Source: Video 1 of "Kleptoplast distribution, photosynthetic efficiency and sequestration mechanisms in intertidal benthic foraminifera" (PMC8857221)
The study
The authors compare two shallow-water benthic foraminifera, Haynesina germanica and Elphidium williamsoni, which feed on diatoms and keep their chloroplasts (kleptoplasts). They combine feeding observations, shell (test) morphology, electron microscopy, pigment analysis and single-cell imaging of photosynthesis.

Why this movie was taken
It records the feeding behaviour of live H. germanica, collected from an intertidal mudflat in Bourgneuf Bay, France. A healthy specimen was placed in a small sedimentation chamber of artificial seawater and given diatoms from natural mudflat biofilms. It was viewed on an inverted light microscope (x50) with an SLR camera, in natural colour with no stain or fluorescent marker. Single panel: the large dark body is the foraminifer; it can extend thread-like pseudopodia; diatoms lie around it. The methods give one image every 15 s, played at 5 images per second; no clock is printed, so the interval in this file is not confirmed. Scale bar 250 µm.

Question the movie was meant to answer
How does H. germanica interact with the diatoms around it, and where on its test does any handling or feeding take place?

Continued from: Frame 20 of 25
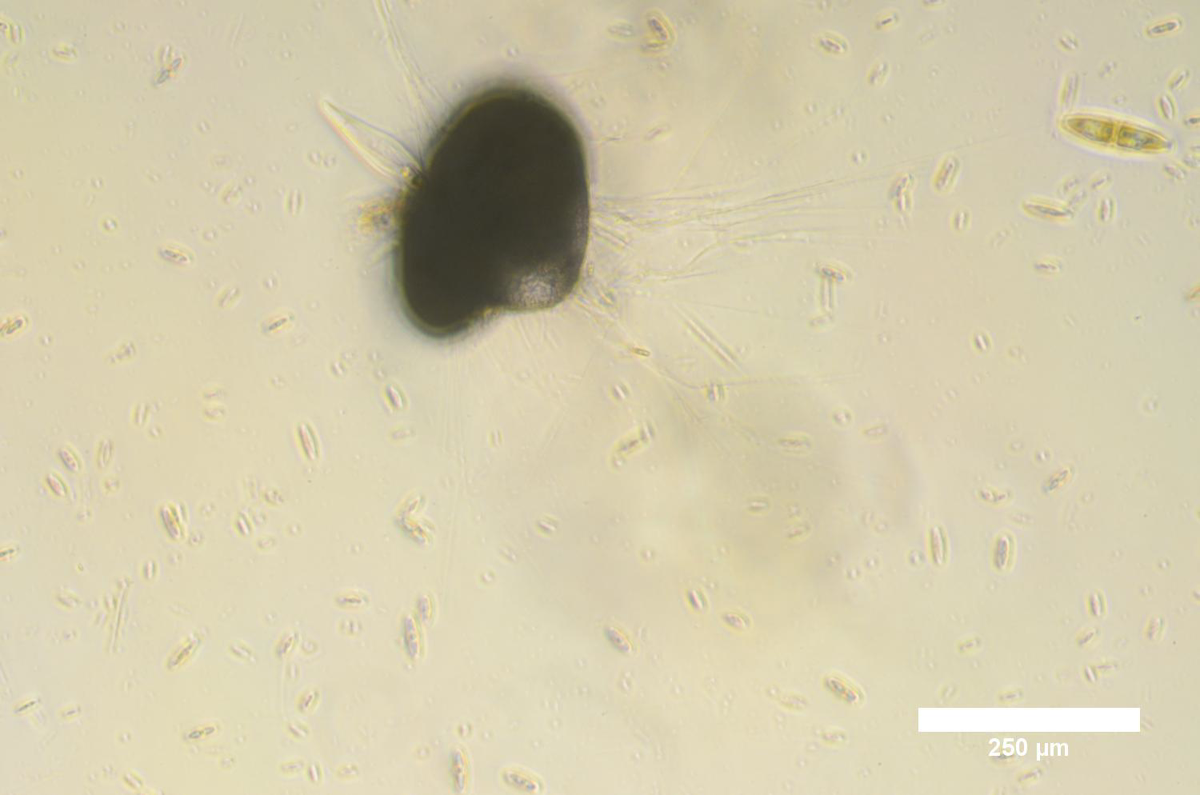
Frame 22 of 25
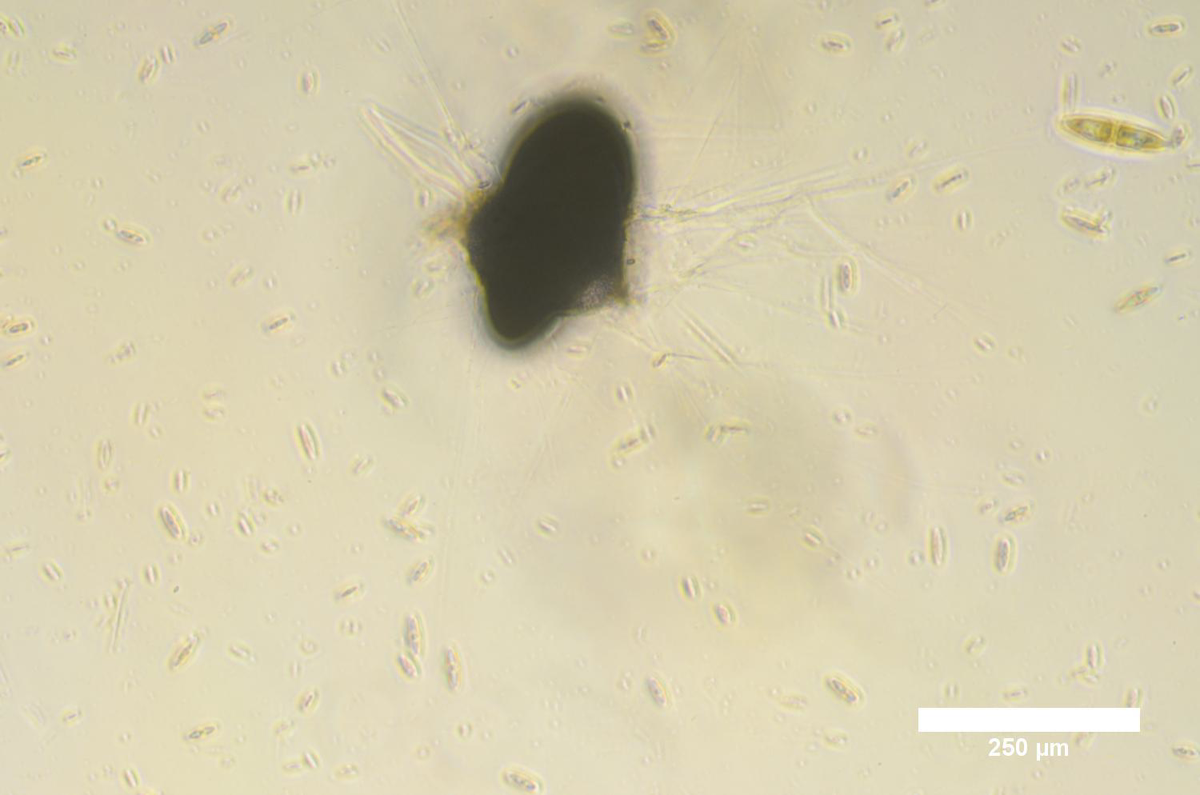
The foraminifer changes course and hauls itself about 65 µm toward the strand fan beside the last chamber, while the large free diatom and two rod-like diatoms lying within the fan stay put. The fan's long, fairly parallel strands regroup into a thicker, branching bundle as the test approaches, so fusion and shortening of anchored reticulopodia probably supply the pull.

The roll continues toward an edge-on view, mostly in the first step, exposing more of the prey-bearing flank. The clear frustule stays gripped beside the waist, again favouring an umbilical hold. It looks longer and broader, through turning or perhaps separating valves. The golden mass now forms a ragged collar joining its held end to the test, strengthening the case that the cell is retaining diatom contents outside. Its larger appearance could be exposure alone, and uptake remains unseen.

The small golden diatom on the fan strand shifts about 20 µm, not toward the test, so it is not being reeled in; outward carriage or gliding could explain this.

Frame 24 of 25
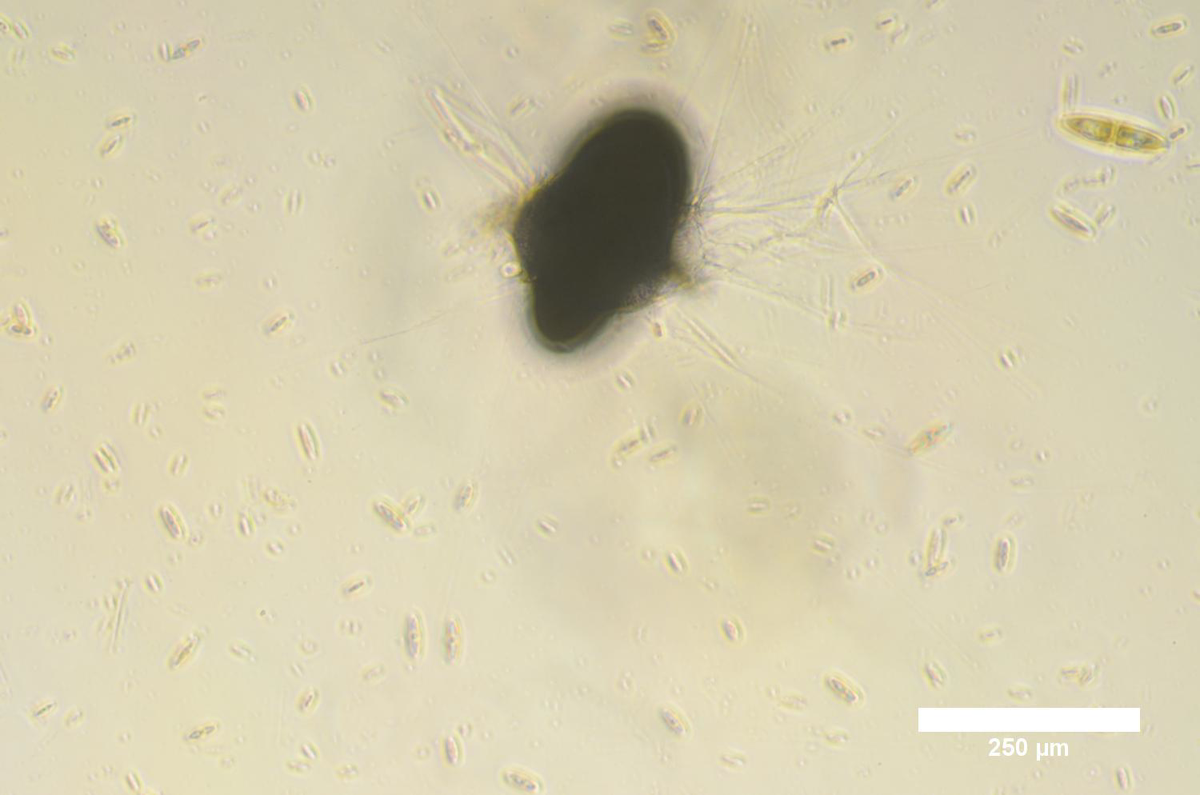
The foraminifer keeps hauling itself toward the fan beside the last chamber, advancing about 55-60 µm in two similar steps. The fan's main branching node first shifts outward almost as far as the test advances, so the network is still rearranging and the gap hardly closes. In the last step the node moves only about 10 µm while its distance from the test falls from about 175 to 155 µm, as expected if strands anchored ahead shorten as they pull. Nearer the test, the strands splay into a denser mesh.

The empty frustule travels along at the same exposed length, turning slightly with the test, and its golden collar persists, so the hold remains firm but uptake is still unseen. On the opposite flank, brownish material becomes more conspicuous beside a granular patch of test. This could be a second gathering site, though turning or focus may contribute. The patch is continuous with the translucent last chamber, now seen nearly edge-on, so its grain could be wall texture or contents as well as tubercles.

The small golden diatom on the fan strand now moves about 35 µm toward the test, mostly in the last step. With the test's own advance, this narrows the gap between them from about 80 to under 30 µm; the diatom may be reeled in, though gliding is possible. A golden diatom outside the fan travels more than 100 µm per step, almost certainly by gliding.

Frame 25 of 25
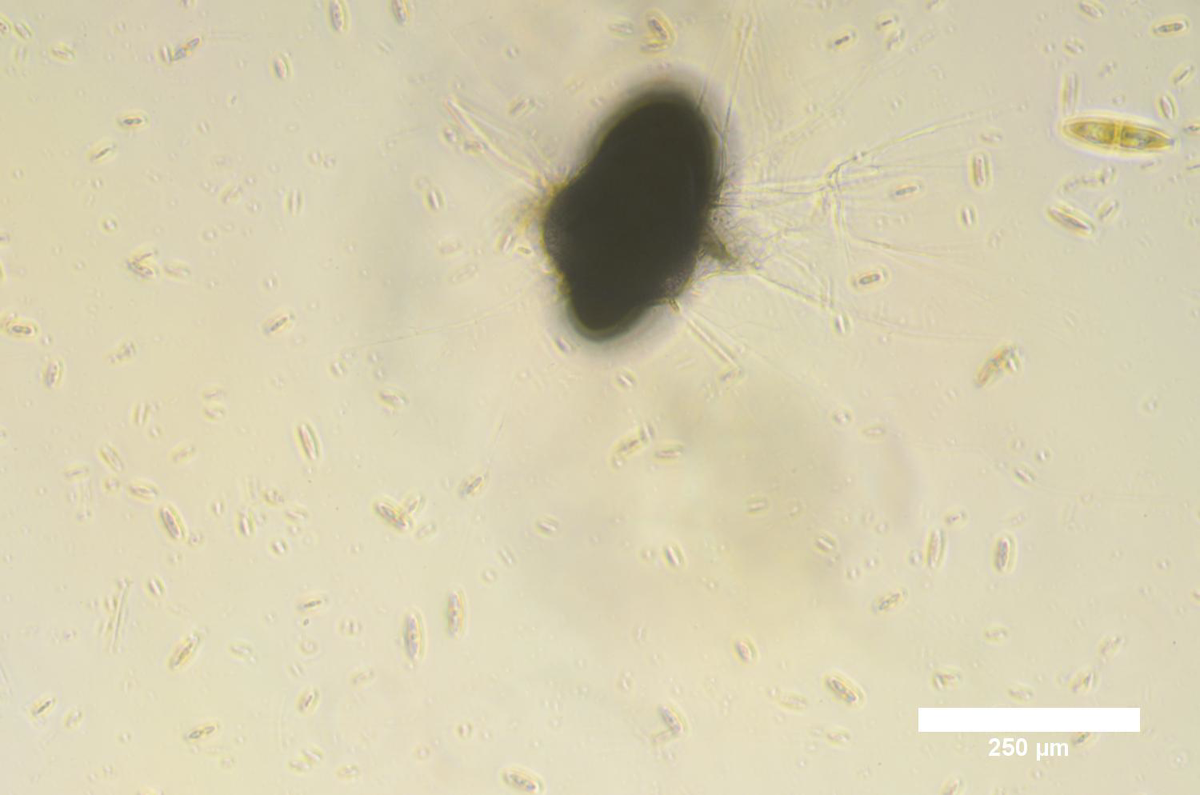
The foraminifer keeps hauling itself toward the fan, advancing about 40 µm while the branching node ahead barely moves, which again fits strands shortening against a fixed anchorage. It also closes on prey: the small golden diatom on the fan strand crosses the remaining gap and now abuts the granular patch. The diatom moved about 30 µm, in much the same direction as the test, so its own movement and the test's advance both closed the gap. A strand drawing it in is likely, but gliding is not excluded.

On that flank the brownish material now stands out as a pointed wedge within a dense mesh of pseudopodia, so a second gathering site looks more convincing, though a slight roll helps expose it. Granular texture borders both flanks at the waist. In this planispiral species, that could mark the two tuberculate umbilical areas seen edge-on, but also the two side lobes of the last chamber, whose wall is granular too.

The empty frustule and golden collar remain on the other flank. The movie thus places prey handling at the waist, probably umbilical, and supports extraction of diatom contents; frustule breakage and plastid entry were never resolved.

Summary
*Haynesina germanica* used reticulopodia to crawl, hold prey and gather its contents at the same time. The large diatom was already gripped at frame 1. Its golden contents clumped, shifted toward the held end (frame 7) and left nearly clear silica by frame 14, while golden material persisted outside the test as a tuft or collar. These changes support extraction through the held end, although rolling alternately hid and exposed material.

The test crawled with its prey, changed course several times and rolled from a waisted, probably edge-on view to a broad side view (around frame 17) and back. From frames 22 to 25 it moved toward a branching node of its strands. The node first shifted with the rearranging network, then stayed nearly fixed (frames 23-25) while its gap to the test fell from about 175 to 115 µm, as expected if anchored strands shorten and pull. A small golden diatom on a strand, about 105 µm away at frame 21, touched the test by frame 25. The test's own approach supplied much of that closure; the diatom was probably also reeled in at frames 24-25.

At 15 s per frame, the series would span about 6 minutes, but the interval is unconfirmed. The step-by-step path of about 0.9 mm would then mean roughly 9 mm/h, rolling included. Reported average speeds on glass are about 2-4 mm/h [PMC7889916], so this was either a fast burst or a longer interval. Capture, frustule breakage and uptake were not seen.

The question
The movie answers it partly. *H. germanica* interacts with diatoms through reticulopodia that grip, carry and probably reel them in, and it very likely empties the large one from its held end (frames 1, 7, 14 and 20). Handling repeatedly occurs at the waist of the test, on one flank with the large diatom and probably on the other with the brownish clump (frames 1, 7 and 25). The rolling between frames 14 and 25 favours the two umbilical areas. Teeth and tubercles are known there and around the aperture [PMC3866275], but the opaque test hides the contact surface, and the granular patches at frames 24-25 may simply be the edge of the last chamber. The movie therefore locates handling fairly well, but does not show tubercles opening a frustule or where food enters.

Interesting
First, diatom contents stay outside the test, from the plume at frame 4 to the collar at frame 25. The cell may sort or begin processing plastids before ingestion, though this could simply be a slow queue or leakage. I am fairly confident of the retention, but not of sorting. Time-lapse chlorophyll fluorescence, followed by electron microscopy of the collar, could test this.

Second, material on opposite flanks (frames 1, 7 and 25) suggests that both umbilical areas handle food at once. I am moderately confident, because rolling repeatedly hides one flank. Simultaneous views from two sides, with differently labelled diatoms, could show whether both sites process prey and feed the same cytoplasm.

Third, the cell hauls itself toward a nearly fixed node while a small diatom on a strand comes in to the test (frames 23-25); a tiny diatom may also approach along a strand at frames 12-14. One network may combine anchored traction with inward transport. I am fairly confident of traction, less so of transport, since diatoms glide and the moving test closes part of the gap. Inert beads would exclude gliding, and reversible microtubule inhibitors would test the machinery.

